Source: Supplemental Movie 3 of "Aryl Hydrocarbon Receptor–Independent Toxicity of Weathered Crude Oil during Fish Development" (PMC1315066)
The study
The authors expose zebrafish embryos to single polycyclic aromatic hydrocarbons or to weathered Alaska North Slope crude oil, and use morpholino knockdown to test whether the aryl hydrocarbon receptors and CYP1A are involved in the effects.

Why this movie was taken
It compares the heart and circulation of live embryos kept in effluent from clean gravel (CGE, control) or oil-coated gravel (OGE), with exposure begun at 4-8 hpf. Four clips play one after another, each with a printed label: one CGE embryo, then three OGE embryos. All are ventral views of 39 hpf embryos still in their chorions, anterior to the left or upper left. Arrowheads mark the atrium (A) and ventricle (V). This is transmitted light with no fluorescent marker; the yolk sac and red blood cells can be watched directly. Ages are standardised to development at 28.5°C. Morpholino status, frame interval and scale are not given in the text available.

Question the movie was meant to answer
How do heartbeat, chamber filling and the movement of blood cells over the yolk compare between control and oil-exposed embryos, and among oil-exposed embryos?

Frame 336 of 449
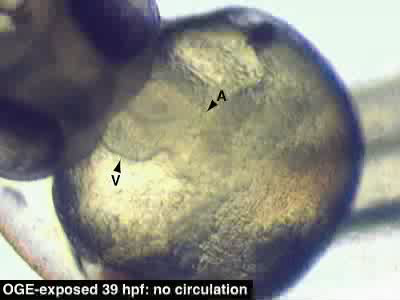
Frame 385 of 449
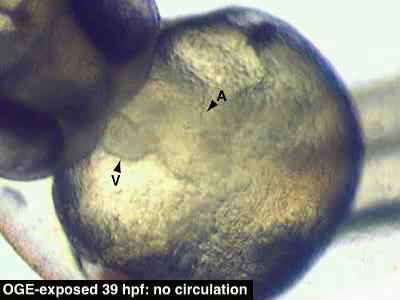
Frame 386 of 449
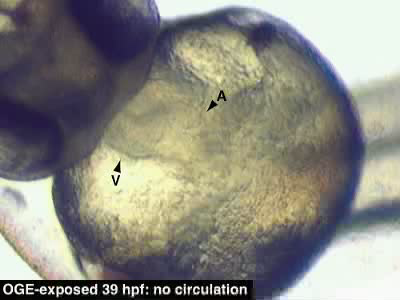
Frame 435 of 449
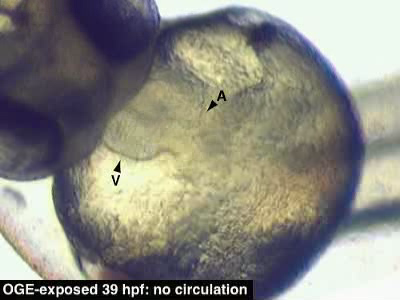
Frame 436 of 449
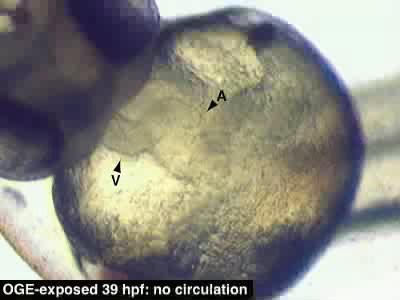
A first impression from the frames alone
A regular heart with coupled chambers produces no visible circulation. The ventricle widens and compacts about every 3.6 frames for the whole live part of the clip, and a pale area beyond its notch, probably the atrium, alternates with it. The yolk grain and the orange patch stay still. The total loss of flow therefore coexists with an intact-looking rhythm, which separates pump output from rhythm. It differs from the dropped-beat block that tricyclic aromatics are known to cause. A lengthened but complete conduction delay cannot be excluded at three to four frames per beat.

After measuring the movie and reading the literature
Oil-exposed heart beats regularly, yet blood stands still
In one oil-exposed zebrafish embryo the heart chambers beat in step with none of about 28 beats missed while no red-cell stream is seen, as the authors already report and attribute to weak contraction without conduction block.

The reader saw a heart with a regular, coupled beat and no moving blood. In this one embryo that holds. Its cause is untested: the movie gives no chamber volume, atrioventricular delay, plasma flow or arterial flow.

The live part of the fourth clip (frames 337-439) holds about 28 beats at 0.275 cycles per frame. The ventricle, the pale area and the atrial arc by the A arrow share that frequency; yolk, head and orange pool do not. Ventricle and pale area move roughly in antiphase. Three to four frames per beat is sparse, but a regular beat can be folded into one cycle. Frame times wander in a five-frame pattern in all four clips, which creates a false slow rhythm; correcting it sharpens the fold. The worst real beat leaves 1.4-2.2 grey levels of error, a simulated missed beat at least 2.9-6.0.

The paper's own movies supply a real control. Two clips labelled 2:1 block show half-frequency power 0.85-1.0 times the main beat; the fourth clip shows 0.009, and all five oil panels tested are at most 0.039. A more elaborate version of this test missed one of the two controls, so I rely on the simpler one.

The blood looks still. Frame-to-frame changes affect 23-26% of pixels in the blood regions of the other three clips and 1.8% here. Against full certainty, a comparison of keyframes, meant to bypass compression, found no displacement here but also none in the good-circulation clip. It is not evidence, and slow creep stays possible.

The beat is not wholly intact: its period is 3.64 frames against 3.03 in the control clip, one embryo each. The interpretation is therefore only partly supported.

The authors already say this. The legend blames poor contractility; the text reports bradycardia and no AV-block arrhythmia in oil-exposed embryos, contrasting this with the single tricyclics; Figure 5F counts the no-circulation class. A later paper reports reduced contractility without AV block in oil-exposed zebrafish (PMC4979050).

Two observations sit awkwardly with weak contraction alone: wall motion looks large and the ventricle is not red. Backflow or red-cell exclusion could contribute, but one embryo without a volume or plasma measure cannot show it. The finding is real and published; what is added is only a beat-by-beat check.

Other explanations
1. Dropped beats or 2:1 block hidden by 3-4 frames per beat. AGAINST: simulated drop and two real 2:1 controls. The jitter-fitted test missed one control, but the uniform test did not. About 2%.
2. Lengthened but complete AV delay. Not measured. About 15% as a contributor; it would not alone be expected to stop flow.
3. Sloshing without net forward flow (regurgitation). FOR: large wall motion; the milder clip is labelled regurgitation. AGAINST: no beat-locked brightness signal in the orange pool. About 25%.
4. Red cells stuck or excluded while plasma moves. FOR: ventricle not red, R/G 1.005 versus 1.094 in the orange patch and 1.025 in reference yolk. Plasma is invisible here. About 15% as main cause.
5. Compression hides flow. AGAINST: the same codec shows streams in 3 of 3 other clips. FOR: the keyframe check meant to bypass the codec cannot detect even good circulation in clip 2. Ordinary or weak streaming hidden: about 5%; slow creep remains open.

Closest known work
PMC1315066 (source, opened): the same result and the same contrast with AV block. Left as new: only the beat-by-beat and half-frequency measurement.
PMC4979050 (opened at search words): nearest other paper. Crude-oil-exposed zebrafish at 48 hpf had 'reduced contractility but not AV block arrhythmias'; it treats rate/rhythm and contractility as separate targets. Differs in oil and stage; in haddock some ventricles are silent.
PMC3364156 (opened at search words): slower aortic blood flow in Macondo-oil zebrafish larvae; chamber coupling not seen in the passages read.
PMC4561892 (opened by search words, reference list only): abstract states that oil disrupts excitation-contraction coupling.

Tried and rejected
Keyframe displacement as codec-independent proof of no flow: failed its positive control in the good-circulation clip, so withdrawn. Jitter-fitted half-frequency test: missed 1 of 2 known 2:1 clips and gave raised half-frequency values in two control embryos (Movie 2 CGE 36 hpf 0.163; Movie 4 CGE 0.136), so replaced by the uniform spectrum. The Movie 2 CGE 64 hpf fit locked onto a jitter alias. A side peak near 0.075 cycles/frame looked like beat alternation but is the timing artefact. Ventricular edge tracking was too noisy. Wall motion was not compared between clips because views differ, and beats per minute are not given because the frame interval is unknown.

